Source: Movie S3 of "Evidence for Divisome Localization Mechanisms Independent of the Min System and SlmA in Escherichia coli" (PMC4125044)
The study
The authors use quantitative fluorescence imaging to study where E. coli places its division machinery when two known regulators of Z-ring placement, the Min system and the nucleoid occlusion factor SlmA, are missing. The Z-ring is the ring-like FtsZ structure that starts cell division. The Ter macrodomain is the chromosome region around the replication terminus, organised by the protein MatP.

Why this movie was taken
It is a time lapse of a long ΔslmA Δmin double mutant cell (the paper calls cells over 6 µm longer), growing slowly in M9 minimal medium under agar at 28°C; doubling time is about 120 min. Green: ZipA-GFP, a marker of the Z-ring. Red: MatP-mCherry, expressed from its own locus, marking the Ter macrodomain. Grey: phase contrast, showing the cell outline. Single overlaid panel, 18 frames; the frame interval is not stated and no clock is visible in the frames checked. Scale bar 2 µm.

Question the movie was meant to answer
Where are the Z-ring and Ter markers in a long cell lacking both regulators, and how do their positions change over time and relative to each other?

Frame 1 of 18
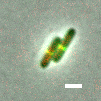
Each E. coli cell divides by assembling FtsZ into a Z-ring at its middle. ZipA tethers FtsZ to the membrane, so ZipA-GFP reports where the ring sits. Normally, Min oscillations keep FtsZ off the poles, while DNA-bound SlmA blocks assembly over most of the nucleoid; SlmA binding sites are largely absent from Ter. MatP condenses Ter, and in other work it links Ter to the ring through ZapB and ZapA (PMC4396457). With Min and SlmA both gone, the movie tests whether some positional cue remains and whether it travels with Ter, which tends to reach midcell late in the replication cycle.

Two cells lie side by side, probably sisters, and both have already placed a ring. ZipA forms one band across each cell: at the middle of the one farther from the scale bar (the neighbour), and slightly off centre, at about 0.58 of the length, in the one nearer the scale bar. Neither has a distinct polar ring. Something other than Min and SlmA can therefore position FtsZ here. MatP peaks on the band in both cells, even where the band is off centre. It is most compact in the cell nearer the scale bar; in the neighbour it also extends in grainy signal to either side, so whether Ter is one focus or separating is unclear. Neither cell is visibly constricted. By the scale bar they are about 3.9 and 4.4 µm long, so neither yet meets the paper's "long" criterion.

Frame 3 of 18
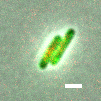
Both cells have lost their compact Z-rings without dividing. The cell nearer the scale bar loses its band first, in the previous frame, while its neighbour still holds a sharp one; then that too gives way to broad, patchy ZipA. Each cell remains unconstricted and about 8% longer, so elongation continues without division. Because one ring was sharp while the other was gone, the first loss is hard to blame on focus or display; the second could include some blur in the ZipA image, although the outlines stay sharp. The brighter diffuse ZipA here is mostly display scaling, since the background rises with it. In other work on slow-growing E. coli, FtsZ assemblies appear and disappear early in the cycle before a persistent ring forms (PMC9426451). These may be such immature rings, with FtsZ spreading among sites that Min and SlmA would normally close.

ZipA is also enriched toward one pole of the cell nearer the scale bar, where MinC would normally inhibit FtsZ, but it forms no distinct polar ring. MatP stays centred where each ring had been, with grainier signal around it in this cell. A centrally placed Ter therefore does not guarantee a lasting ring, but it could mark the site for the next one.

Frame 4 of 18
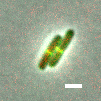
Both cells again hold a sharp, single Z-ring at or near midcell, so the central site remains the preferred one without Min or SlmA. ZipA has narrowed from broad patches into one transverse band per cell, and the polar enrichment in the cell nearer the scale bar has gone without having become a ring. FtsZ has probably reassembled there, since its polymers exchange quickly. Each band returns to its earlier fractional position, at the middle of the neighbour and at about 0.57 of the length in the other cell, so the positional cue outlived the dispersal of the ring.

MatP had stayed at both sites and now overlaps both bands, which fits Ter marking where the ring rebuilds; a nucleoid or geometric cue at the same place would look the same. Grainy MatP signal also extends away from the bands, most clearly toward the outer pole of the neighbour, but it is too noisy to show Ter separating. Neither cell is visibly constricted, and growth since the last frame is slight.

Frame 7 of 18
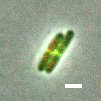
Both cells keep elongating while their Z-rings hold near midcell. Each lengthens by roughly 15%, to about 5.0 and 5.6 µm by the scale bar, and they slide along each other as they grow. The rings keep their fractional positions, the middle of the neighbour and about 0.55 of the other cell, so they do not stay a fixed distance from a pole. Either the cue is re-read as the cell grows, or the ring rides on wall that is lengthening on both sides; the frames cannot separate these. The ZipA band in the cell nearer the scale bar moves with its own cell body, bringing the two rings almost end to end. The bands persist throughout this stretch, as expected once early assemblies have matured.

Neither ring visibly constricts; septal synthesis may not have started, or the furrow may be too shallow to resolve. MatP still overlaps part of each ring, with grainy signal on both sides, most clearly in the neighbour. Ter copies might be starting to separate, but the pattern fluctuates too much to say. Some ZipA along the cells' contact probably reflects two adjacent membranes. One weaker patch in the cell nearer the scale bar also reaches its outer edge, about 0.4 of the way along, where the neighbour has no band, so FtsZ may be assembling at a second site there.

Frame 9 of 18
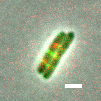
The neighbour now looks as if it has segregated its Ter region while keeping its Z-ring at midcell. MatP overlapped the ring, then shifted mainly into one half of the cell, and now forms a strong cluster on one side of the ZipA band and a weaker one on the other, near 0.3 and 0.75 of the length. Two replicated Ter regions have probably moved apart, which would leave DNA-poor space at the division site. The ring therefore does not simply follow Ter once it has formed, although Ter could still have placed it earlier. The weaker cluster is noisy, so this needs to persist. A faint ZipA band already lies beside it, perhaps the first sign of a new ring.

The cell nearer the scale bar reaches about 6 µm, the paper's "long" threshold, as its band weakens at the outer edge. ZipA remains near midcell beside the contact. Fainter ZipA also marks a site in each half: one patch on one side of the ring in the previous frame, and now a band at 0.75 in line with the neighbour's. Both reach this cell's outer edge, so they are not only the neighbour's membrane, and FtsZ may be starting to assemble at future division sites. Neither cell shows a clear furrow.

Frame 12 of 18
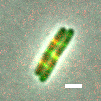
The neighbour is adding division sites at the quarter positions, where its two MatP clusters now lie, while keeping its midcell ring. The separated MatP clusters persist near 0.30 and 0.75 of the length, supporting Ter segregation. ZipA forms bands at both from frame 10, only a frame or two after the clusters separated, and these reach the cell's outer edge. The midcell band weakens as they appear, then regains a similar strength, without visible constriction. FtsZ may be shared among the three sites; MatP could recruit or stabilise it at the quarters through ZapB and ZapA, while the midcell ring persists with little Ter beside it.

The cell nearer the scale bar keeps a strong midcell ring that reaches its outer edge again and overlaps MatP, so its earlier weakening was temporary. It also has fainter ZipA bands on both sides of midcell, at about 0.3 and 0.75. Both reach its outer edge, so they are early extra rings rather than the neighbour's signal. Its MatP stays strongest at midcell, with at most a weak cluster near the 0.75 site and none clear at the other. The cells grow about 15%, to 6.3 and 7.0 µm, so both are now "long". Because Ter and the quarter sites coincide in the neighbour, nucleoid gaps or cell geometry could also guide FtsZ.

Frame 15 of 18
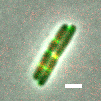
Both cells now appear to be starting to divide at midcell. Their outer edges dip there, more in the cell nearer the scale bar, and a phase-bright gap has opened between them at the same level, as expected if both walls are drawing in. The neighbour does this after Ter has left: its midcell ZipA band carries little MatP, which remains near the quarters. Both of its quarter rings persist, and a shallow dip also marks one of them, so more than one ring may be active.

The other cell still has MatP on its strong midcell ring, so here furrowing begins before Ter has clearly left. This is unlikely to be ZipA signal leaking through, because the neighbour's equally clear ring shows none. Its two extra bands have different fates. The one near 0.75, which has a MatP cluster, became a strong ring from frame 13; the opposite one, with no clear cluster, was lost by frame 14. ZipA has newly brightened between the two adjacent poles at that same end and reaches into this cell's pole, which could be polar FtsZ assembly without Min, but needs to persist.

Both cells grow about 15%, to 7.3 and 8.0 µm, creating room for several sites. Neither has separated.

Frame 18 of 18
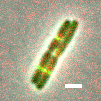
Both cells are now dividing at midcell, and the quarter sites are taking over as the next Z-ring positions. The outer edges pinch inward by roughly 0.1 µm and the gap between the cells widens. Midcell ZipA shrinks to short spots in frame 17, then largely fades. In other work FtsZ likewise leaves the septum shortly before the daughters separate (PMC9426451). Complete separation cannot be resolved.

The neighbour's two quarter rings sharpen, and its edge now also dips at both, more at one, so these sites seem to begin constricting before the daughters have clearly parted. The other cell keeps one clear quarter ring and only weak ZipA at the opposite quarter. The polar ZipA at that end spread across the pole of this cell by frame 16, then faded without becoming a ring: FtsZ can gather at a pole without Min, but did not hold there.

Each cell grows about 14%, to 8.4 and 9.1 µm, so each half is again over 4 µm with these sites near its middle. MatP partly overlaps the quarter rings, clearest in the neighbour, which fits Ter-linked placement, though nucleoid geometry remains possible. In the other cell MatP still lay on the midcell ring in frame 16. Its strongest signal then lies near the quarter that has a ring, with some left beside midcell, but this last frame is noisy.

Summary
FtsZ assembles the Z-ring, reported here by ZipA, while MatP condenses Ter and, in other work, links it to the ring through ZapB and ZapA (PMC4396457). Without Min and SlmA, two adjacent cells, probably sisters, still place one ring at or near midcell (frame 1). The ring disperses in one cell in frame 2 while its neighbour's stays sharp, and in both in frame 3; sharp bands are back at the same sites in frame 4, where MatP had stayed. The cells elongate from about 4 µm to 8.4 and 9.1 µm, doubling every 15–16 frames; at a 120-minute doubling time, that implies about 8 minutes per frame, the interval on the clock of a companion movie of the same double mutant. In the neighbour (the cell farther from the scale bar), MatP resolves into clusters on either side of midcell by frame 9, and ZipA bands form beside both by frame 10 while the midcell ring persists. The other cell keeps MatP on its midcell ring through frame 16. Furrowing at midcell appears shallow in both cells at frame 15 and clearer at frame 18, when midcell ZipA has largely faded. Sharp quarter rings are then present: two in the neighbour, one in the other cell. Complete separation is not resolved.

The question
The movie answers partly. Rings form at midcell, then at the quarters, which become the centres of the future daughters; ZipA gathers at one pole in frames 15–17 but forms no stable polar ring. MatP sits on both midcell rings early, including the ring that is slightly off centre. In the neighbour, Ter reaches the quarters only about one frame before ZipA does, while the old ring outlasts Ter's departure. In the other cell, the extra band that has a MatP cluster becomes a strong ring, and the one without a clear cluster is lost by frame 14. This fits Ter-linked placement, but noisy MatP, touching cells, few sites and coincident nucleoid or geometric landmarks prevent proof.

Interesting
First, the neighbour's midcell ring outlasts its local MatP (from frame 9 until it closes down around frame 17), while MatP outlasts the ring in frame 3. Ter may help start or restart a ring without being needed to maintain it. I am moderately sure. Tracking rings after depleting MatP or ZapB, with finer timing, would test this.

Second, quarter ZipA appears well before midcell furrowing is clear (frames 9–10 against about 15), and the neighbour's quarters dip before the daughters have clearly parted. Delayed midcell constriction may let the next division sites mature early, or FtsZ may be less restricted without Min. I am fairly sure of the overlap, but not of the cause. Septal-synthesis labelling in single and double mutants at matched lengths would separate these possibilities.

Third, the other cell loses one quarter band, and ZipA then gathers briefly at the pole of that same end. Its Ter may have segregated unevenly, leaving that half without a strong cue, or sites may compete for limited FtsZ; focus or the touching neighbour could contribute. I have low confidence. Z-stacks of isolated cells, a nucleoid label and modest changes in FtsZ level would test it.

